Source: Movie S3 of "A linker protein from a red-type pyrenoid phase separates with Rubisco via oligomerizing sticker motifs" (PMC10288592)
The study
The authors examine PYCO1, a repeat protein from the diatom Phaeodactylum tricornutum, and its interaction with the CO2-fixing enzyme Rubisco, using purified proteins in the test tube as well as algal cells.

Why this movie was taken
It is part of the characterisation of the material properties of droplets (condensates) containing both proteins. No cells are present. Recombinant PYCO1 (2 µM) and Rubisco purified from the diatom (5 µM) were combined in 20 mM Tris-HCl pH 8.0, 150 mM NaCl, in 5 µL. Two batches were prepared separately, one with 5% PYCO1-mEGFP and one with 5% PYCO1-mRuby, then mixed. Green is PYCO1-mEGFP; magenta is presumably PYCO1-mRuby (mCherry channel). Rubisco is not labelled. Two video sets are shown consecutively, so the field and clock may change. The opening frame shows green only and the closing frame both colours; the exact order of channel and merged views is not stated. The clock is in seconds; scale bar 15 µm.

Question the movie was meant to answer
How do droplets carrying different PYCO1 labels behave when they meet, and how are the two labels distributed over time?

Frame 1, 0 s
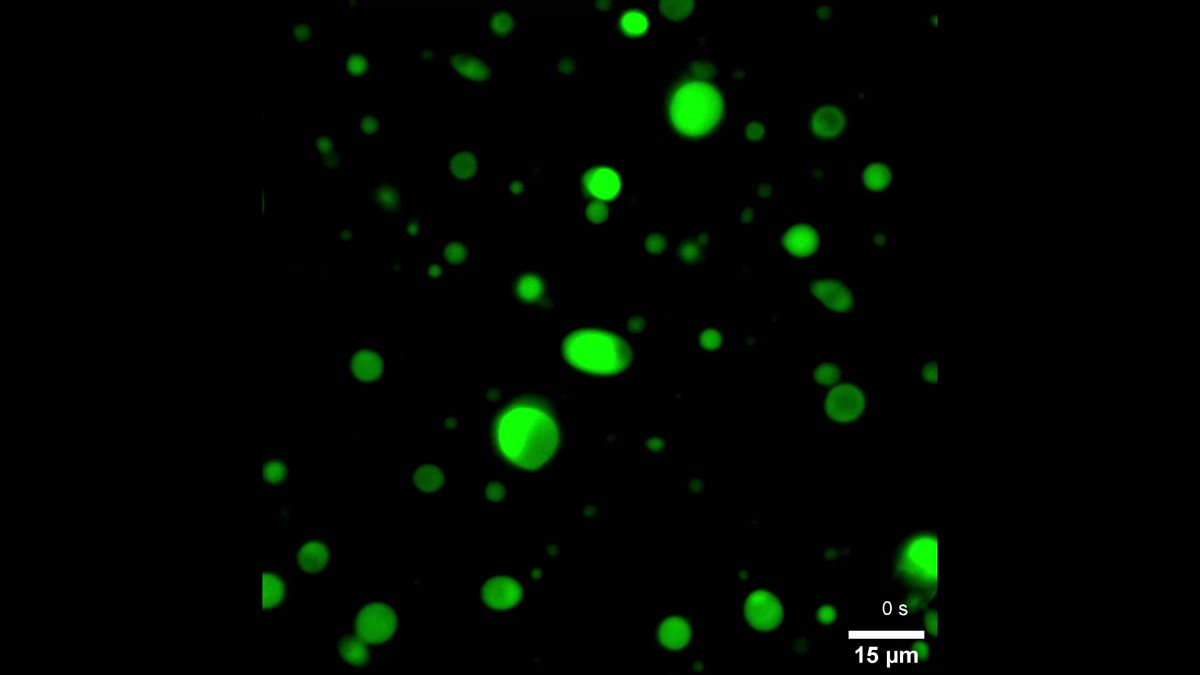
This is a minimal reconstitution of the matrix of a diatom pyrenoid, the chloroplast compartment that packs Rubisco where CO2 is concentrated. PYCO1's repeats probably act as several weak stickers for Rubisco, an enzyme with many identical subunits. Such multivalent binding could cross-link both proteins into a dense phase that separates from buffer. PYCO1 probably also sticks to itself, because the companion movie shows it condensing without Rubisco at a higher concentration. EPYC1, the green-algal linker, needs Rubisco to do so (PMC6265248). Mixing separately labelled batches tests two things: whether droplets fuse and round up, and how quickly PYCO1 moves within and between them.

The proteins have already condensed, into droplets from about a micrometre to roughly 13 µm across, and most are round, as surface tension would make them. PYCO1-mEGFP is very unevenly shared. No mRuby is visible in bright or dim droplets, so both may come from the mEGFP batch, although that channel may not be shown yet. A few dim droplets have a slightly brighter rim than core, suggesting that PYCO1-mEGFP is entering from the surrounding solution and has not yet reached the centre.

Some droplets appear to have fused already: one large, nearly round body holds a bright and a dim part with a sharp border, and an elongated one has a dimmer end. If these are not droplets overlapping in depth, their shape is relaxing faster than PYCO1 mixes inside.

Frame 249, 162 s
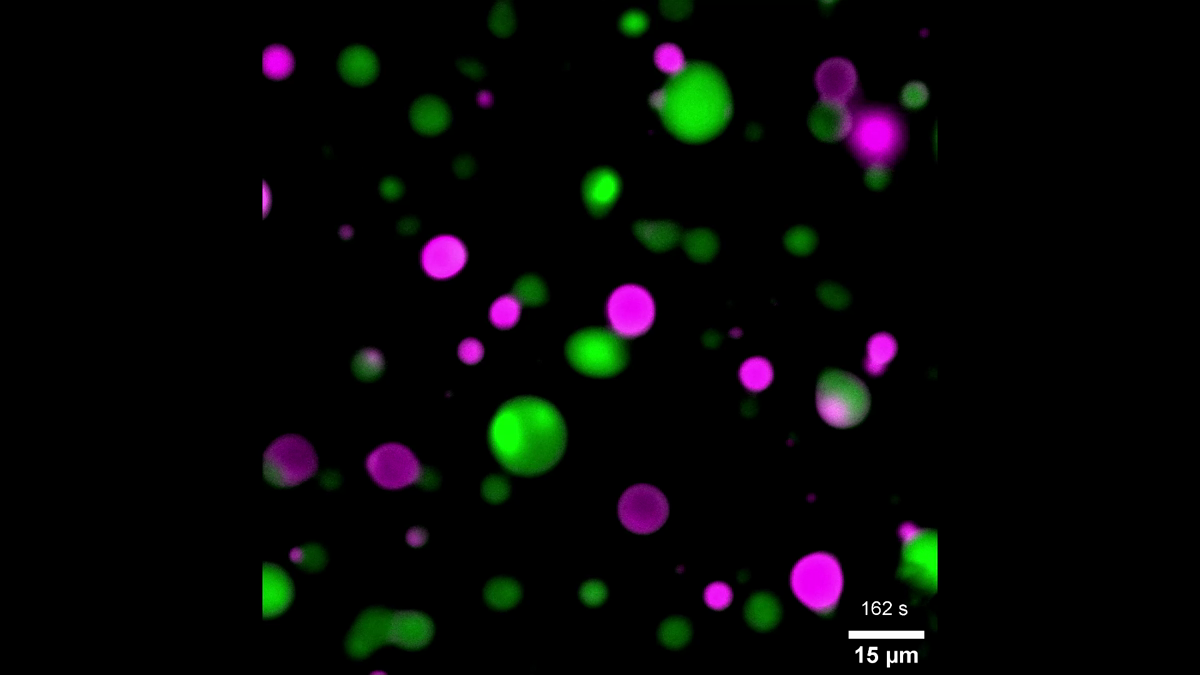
The PYCO1–Rubisco droplets behave as viscous liquids: they fuse, but reshape and mix over minutes. The second batch is now arriving. mRuby-bearing droplets first appear around 31 s and accumulate one by one. They drift sideways while their sections sharpen and widen, then stop, as droplets settling onto the chamber floor would. Bright and dim mEGFP droplets alike lack mRuby when the first mRuby droplets appear, so both probably belong to the mEGFP batch.

One touching pair forms a neck by 54 s, becomes a teardrop by about 80–110 s, and is still not fully round now. Surface tension is pulling it together against high internal viscosity, probably from PYCO1–Rubisco bonds that must break and re-form. An mRuby patch enters that droplet from about 120 s and grades into the mEGFP region, so PYCO1 is intermixing there.

In the large two-part droplet, the sharp mEGFP border has softened but a bright patch persists, consistent with slow PYCO1 diffusion. Other mRuby droplets merely abut mEGFP ones, perhaps before fusing. Even isolated mEGFP droplets have lost about 40% of their signal, so bleaching or exchange with solution, not only dilution by fusion, is dimming them.

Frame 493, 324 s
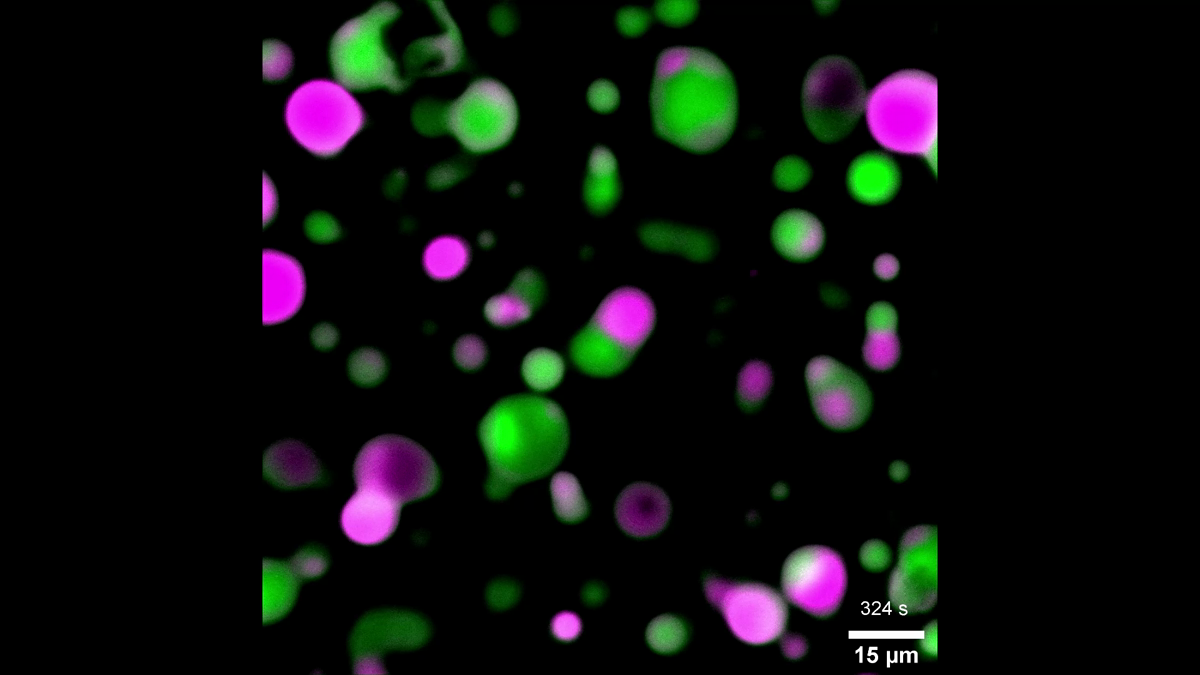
Coalescence is now outpacing internal mixing: surface tension merges the PYCO1–Rubisco droplets into one outline while the labelled PYCO1 stays largely where it started. In the central pair, which I had thought might only be abutting, an mRuby and an mEGFP droplet form a neck by about 216 s and a smooth capsule by 324 s, yet the border between labels remains clear. The largest mEGFP droplet likewise takes in its mRuby neighbour as a distinct patch. Separate labels therefore do not mean immiscible droplets.

PYCO1 does move, however. A droplet about 8 µm across that held an mRuby patch is now almost evenly mixed, as expected if diffusion time rises steeply with size. A smaller mRuby droplet gradually gains mEGFP without an obvious fusion, probably through exchange with solution. An isolated mRuby droplet 11 µm across shows this best: a faint mEGFP rim thickens inward to about 2 µm all round, while its core still holds almost none. PYCO1 therefore probably enters from solution and then diffuses inward slowly. The same core loses mRuby faster than the rim and without a sharp edge, perhaps a bleached interior refilling from outside, though hollowing is possible.

Branched bodies arriving near the edge have not rounded after over a minute, probably clusters relaxing against high viscosity.

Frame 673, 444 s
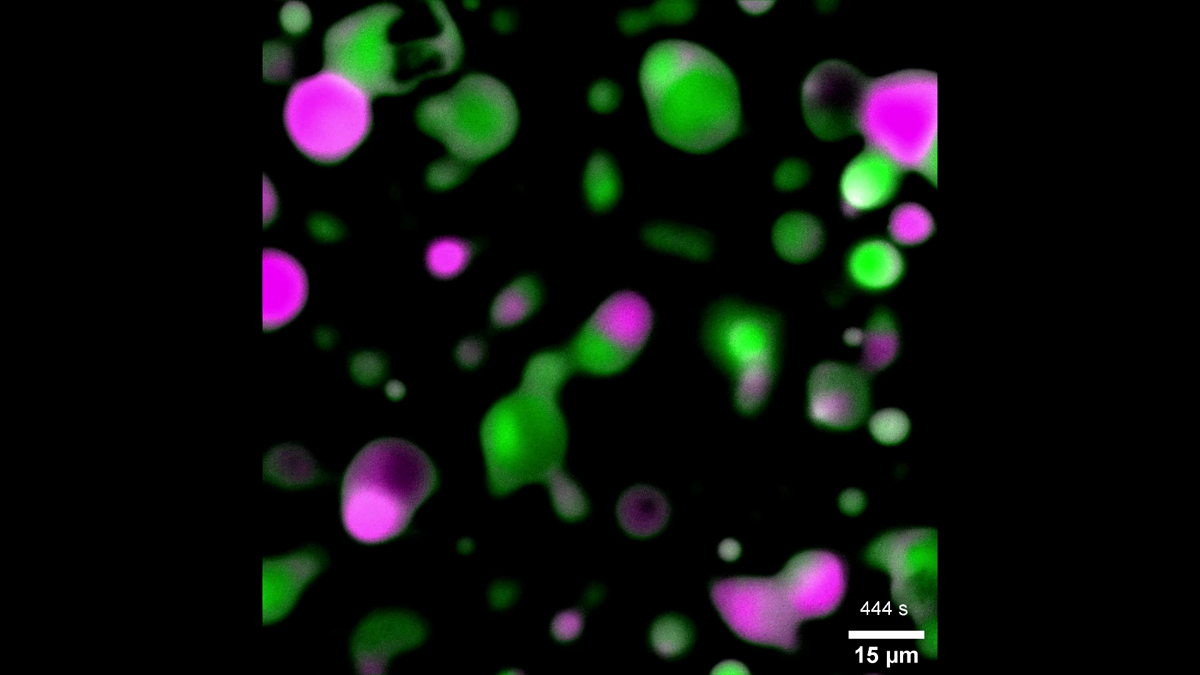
Coalescence now links PYCO1–Rubisco droplets faster than surface tension can round them, so fused chains are forming. A small mEGFP droplet bridges the central two-label capsule and the large mEGFP droplet from about 387 s, and a dual-labelled one joins below. Two mRuby droplets near the edge merge alongside.

Rounding does finish first in simpler cases: the mRuby dumbbell becomes an egg-shaped body within 120 s. Its fresh and dark halves still meet at a sharp border, so the darker interior is barely refilled even across a wide junction, again pointing to slow PYCO1 diffusion.

Mixing continues, however. A droplet about 10 µm across goes from a distinct mRuby side to nearly uniform, though general mRuby fading, probably bleaching, exaggerates this. The central capsule's border is only softened, over 200 s after its neck formed.

Several droplets arrive already carrying both labels, so fusion or exchange was probably occurring before they settled. The loop of condensate around a buffer-filled gap has barely relaxed.

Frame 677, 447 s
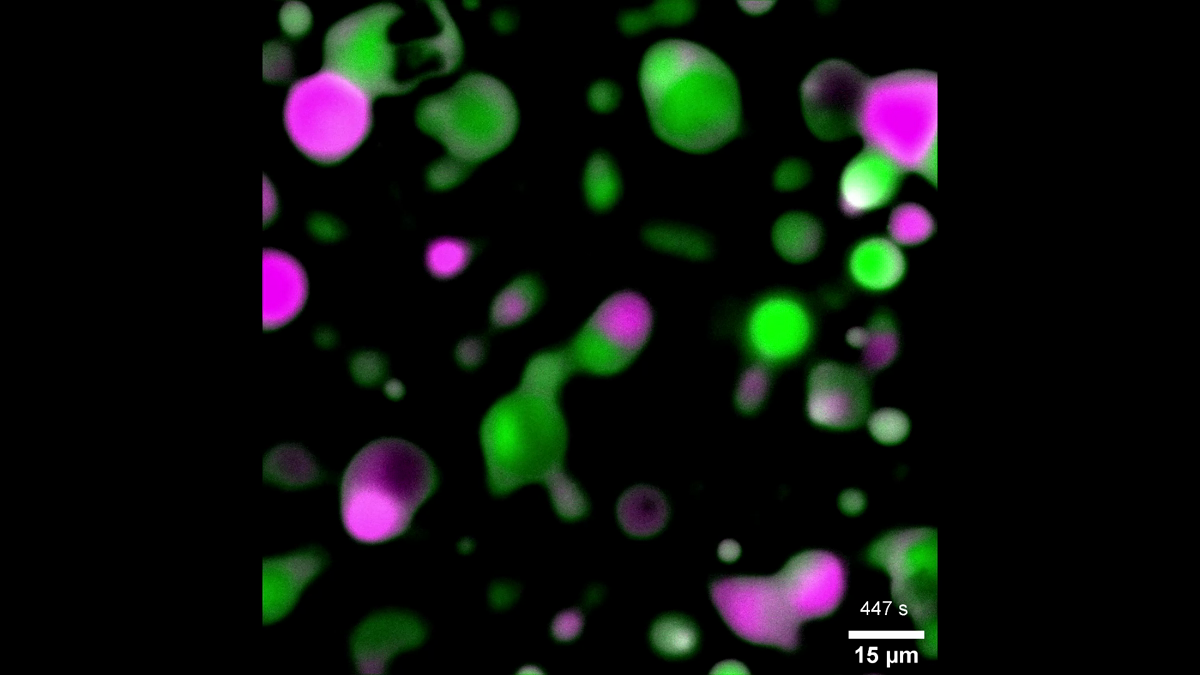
Over these 3 s a PYCO1–Rubisco droplet probably settles into the focal plane, because the change is too fast for the viscous reshaping seen so far. At 444 s a hazy, irregular mEGFP body with a small bright spot joined a dual-labelled appendage. By 447 s a bright mEGFP sphere about 13 µm across lies roughly 6 µm to one side, and only a trace of haze remains. The spot may have been the sphere's lower cap entering the plane, and the haze its defocused light, perhaps overlapping another droplet. A rapid fusion is less likely, since necks here take minutes to relax.

The appendage stays put and dimly mixed, and now looks more separate, so its earlier continuity may have been partly overlap in depth. A smaller droplet near the lower edge gains a bright dual-labelled spot, perhaps another arrival landing on it.

The two-label capsule and fused chains barely change, as expected for condensate that relaxes and mixes over minutes.

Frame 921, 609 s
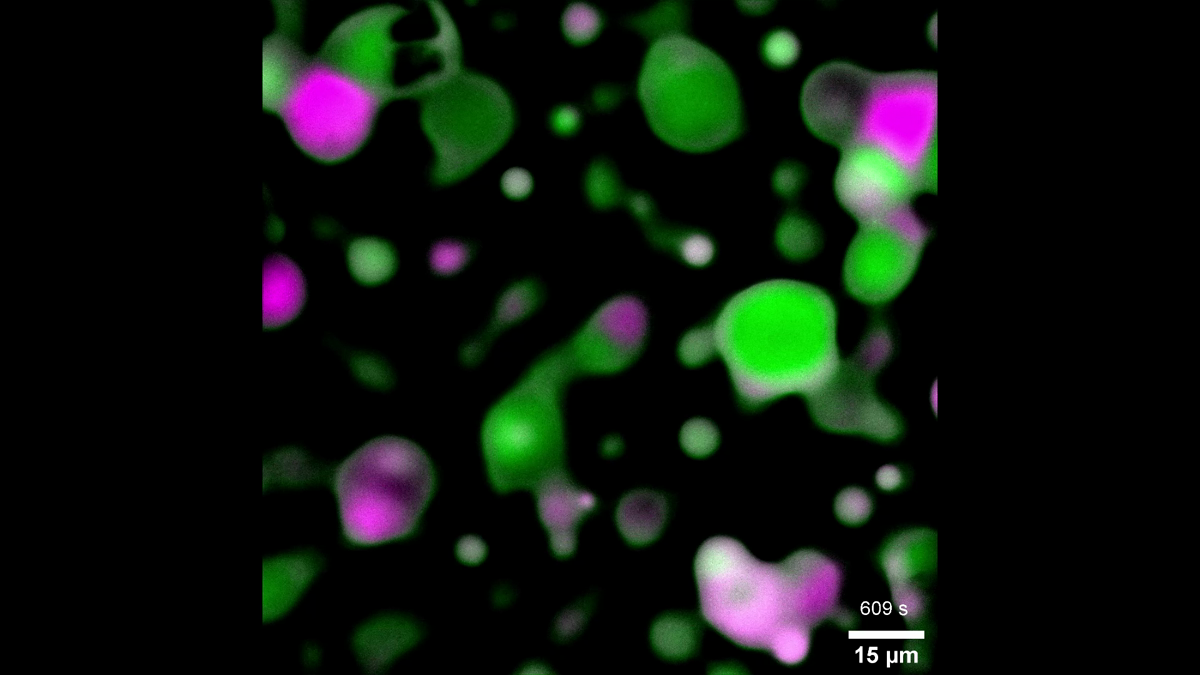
The largest PYCO1–Rubisco droplet is probably flattening onto the chamber floor. Its mEGFP-rich section widens steadily from about 13 to 24 µm, roughly a sevenfold volume gain if it stayed spherical, yet no droplets large enough to supply that are seen joining. This supports settling from above. Adhesion to the floor may also help hold the fused chains and loop out of round, so I earlier put too much on viscosity alone.

A dual-labelled shell around the mEGFP core appears by 501 s and thickens, most where the core meets the appendage. PYCO1 probably enters it from solution and from the mixed neighbours now joining, faster than it crosses the core.

Size sets the pace. A small dual-labelled droplet touches the dark-cored mRuby one by 475 s; they are egg-shaped by 530 s and nearly round by 609 s, their labels much more even. The large upper two-part droplet has lost most of its border, while the central capsule keeps its own. mRuby also fades generally, so bleaching adds to the apparent mixing.

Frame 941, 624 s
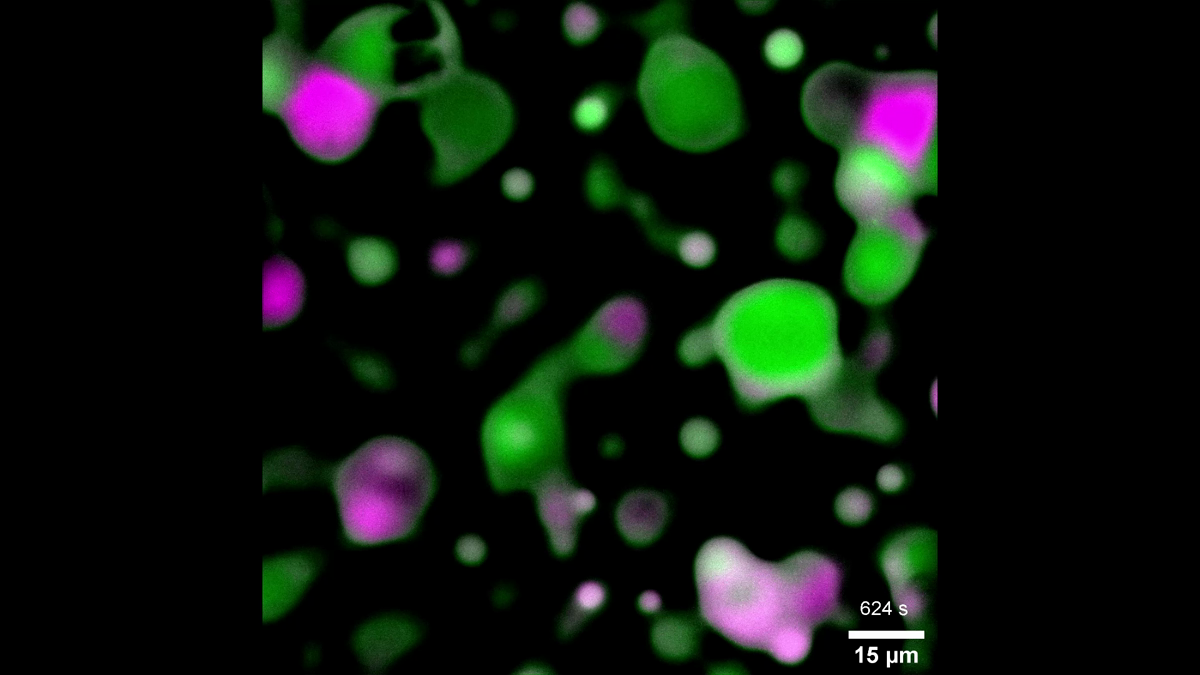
Small PYCO1–Rubisco droplets are still settling onto condensate that is already in place, while the large fused bodies hold nearly still. A small mEGFP-rich droplet in the upper middle moves about 5 µm toward a dim neighbour and meets it by about 612–615 s. It brightens in both labels, too fast for diffusive exchange, so it is probably entering focus. The neighbour now trails from it as a dim tail, which suggests docking, although overlap in depth could look the same. Below, a bright dual-labelled droplet likewise appears at one end of a dim elongated body, and a small mRuby droplet appears beside an mEGFP one without clearly fusing.

The mRuby-rich spot on the central chain's appendage becomes broader and paler within 15 s. PYCO1 can probably cross so small a droplet quickly, though sinking through focus or mRuby bleaching may contribute. The borders in the central capsule and the buffer-filled loop barely change, so larger bodies still relax and mix over minutes.

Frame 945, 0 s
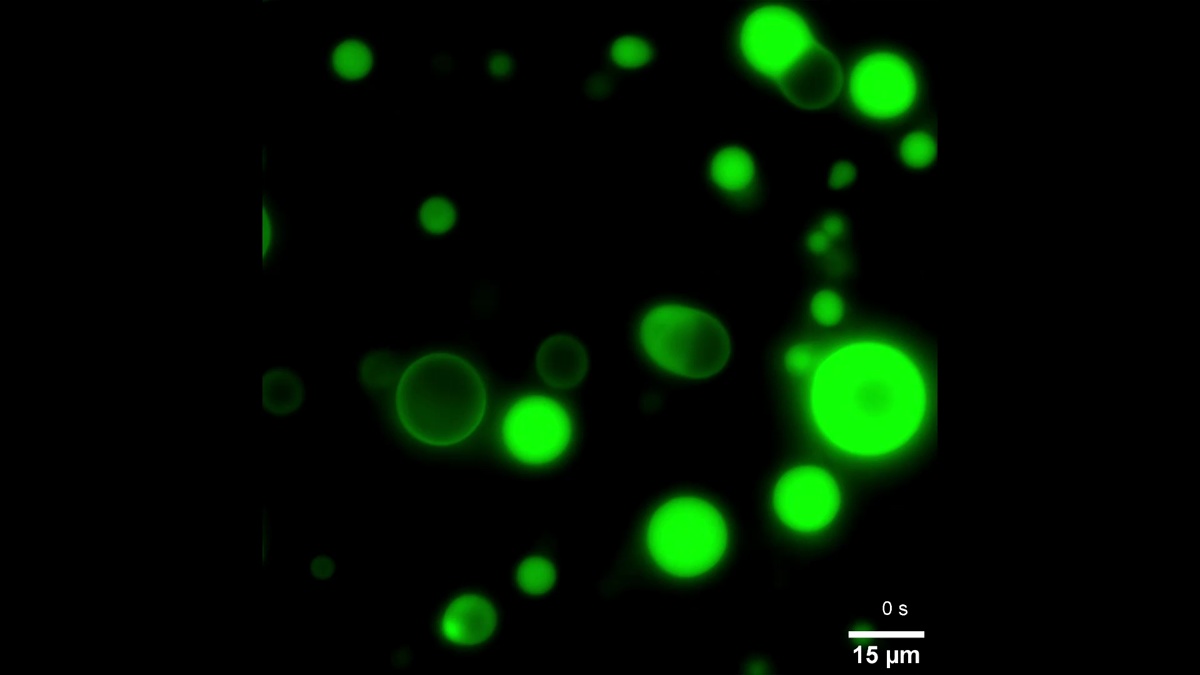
This is a second PYCO1–Rubisco sample or field, with the clock restarted, so the fused chains have not become round or lost mRuby. It catches coalescence early: most droplets are separate and round, up to about 23 µm across, so surface tension has already shaped them.

PYCO1-mEGFP is again unevenly shared. A dim droplet about 17 µm across has a thin mEGFP rim around a dark core, probably because PYCO1 enters from solution and is held near the surface by slow diffusion. Surface binding could look similar. A bright and a dim droplet touch with a sharp border between them, whereas an egg-shaped body grades from a bright to a dim end within one smooth outline, probably an incomplete fusion. The largest droplet's slightly darker centre may be a poorly labelled inclusion.

No mRuby is visible, but whether that channel is displayed is uncertain, so the dim droplets could be mRuby-batch or weakly labelled mEGFP-batch condensate.

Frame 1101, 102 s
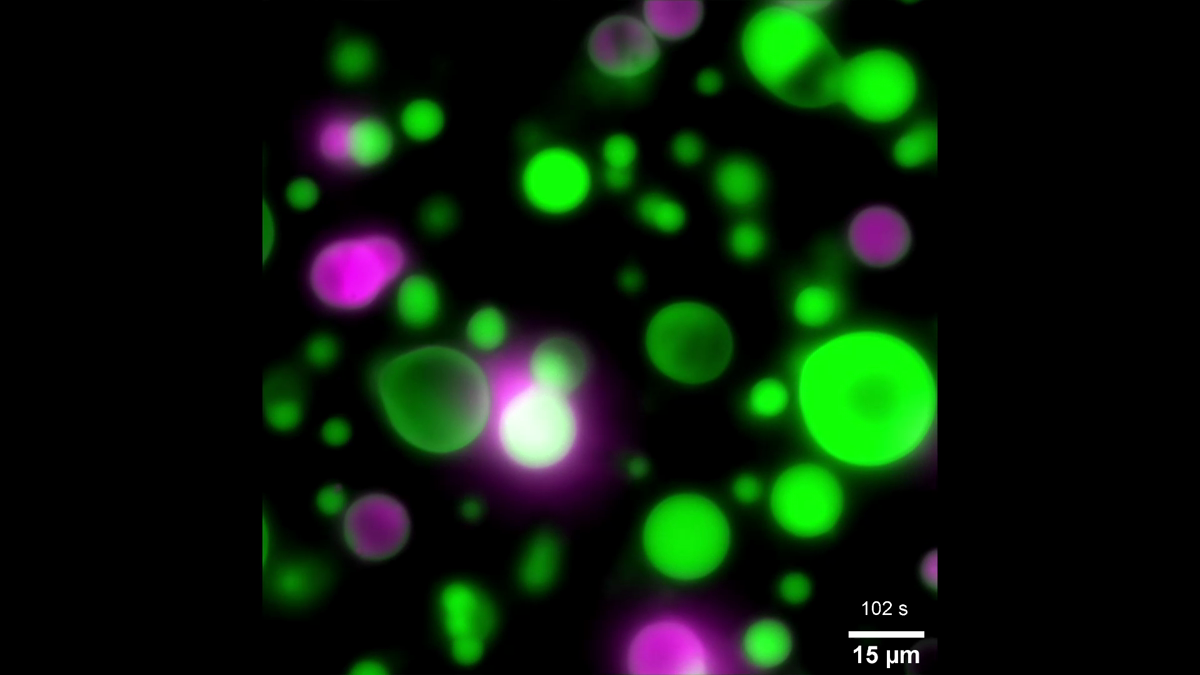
Small PYCO1–Rubisco droplets now fuse and round within about a minute, while labels inside larger bodies even out at very different rates. Two mEGFP droplets, each about 8 µm wide, touch by 37 s, form a capsule by 68 s and a short ellipse by 102 s. The egg-shaped body becomes nearly round and loses most of its gradient, which supports incomplete fusion. The upper bright–dim pair gains one smooth outline and a neck to a third droplet, yet keeps a clear internal border.

The dim rimmed droplet becomes a teardrop as it absorbs its faint neighbour. Its core brightens by about half within the first minute, more than its rim does, probably as PYCO1-mEGFP moves inward; part of the later rise comes with a bright haze spreading over it. It shows no mRuby at 51 s, when other droplets do, so it is probably weakly labelled mEGFP-batch condensate.

mRuby droplets appear from about 25 s. Two develop mEGFP-bearing rims, suggesting uptake from solution. The bright droplet's broad mRuby halo probably comes from an out-of-focus droplet above, so its dual label does not establish mixing.

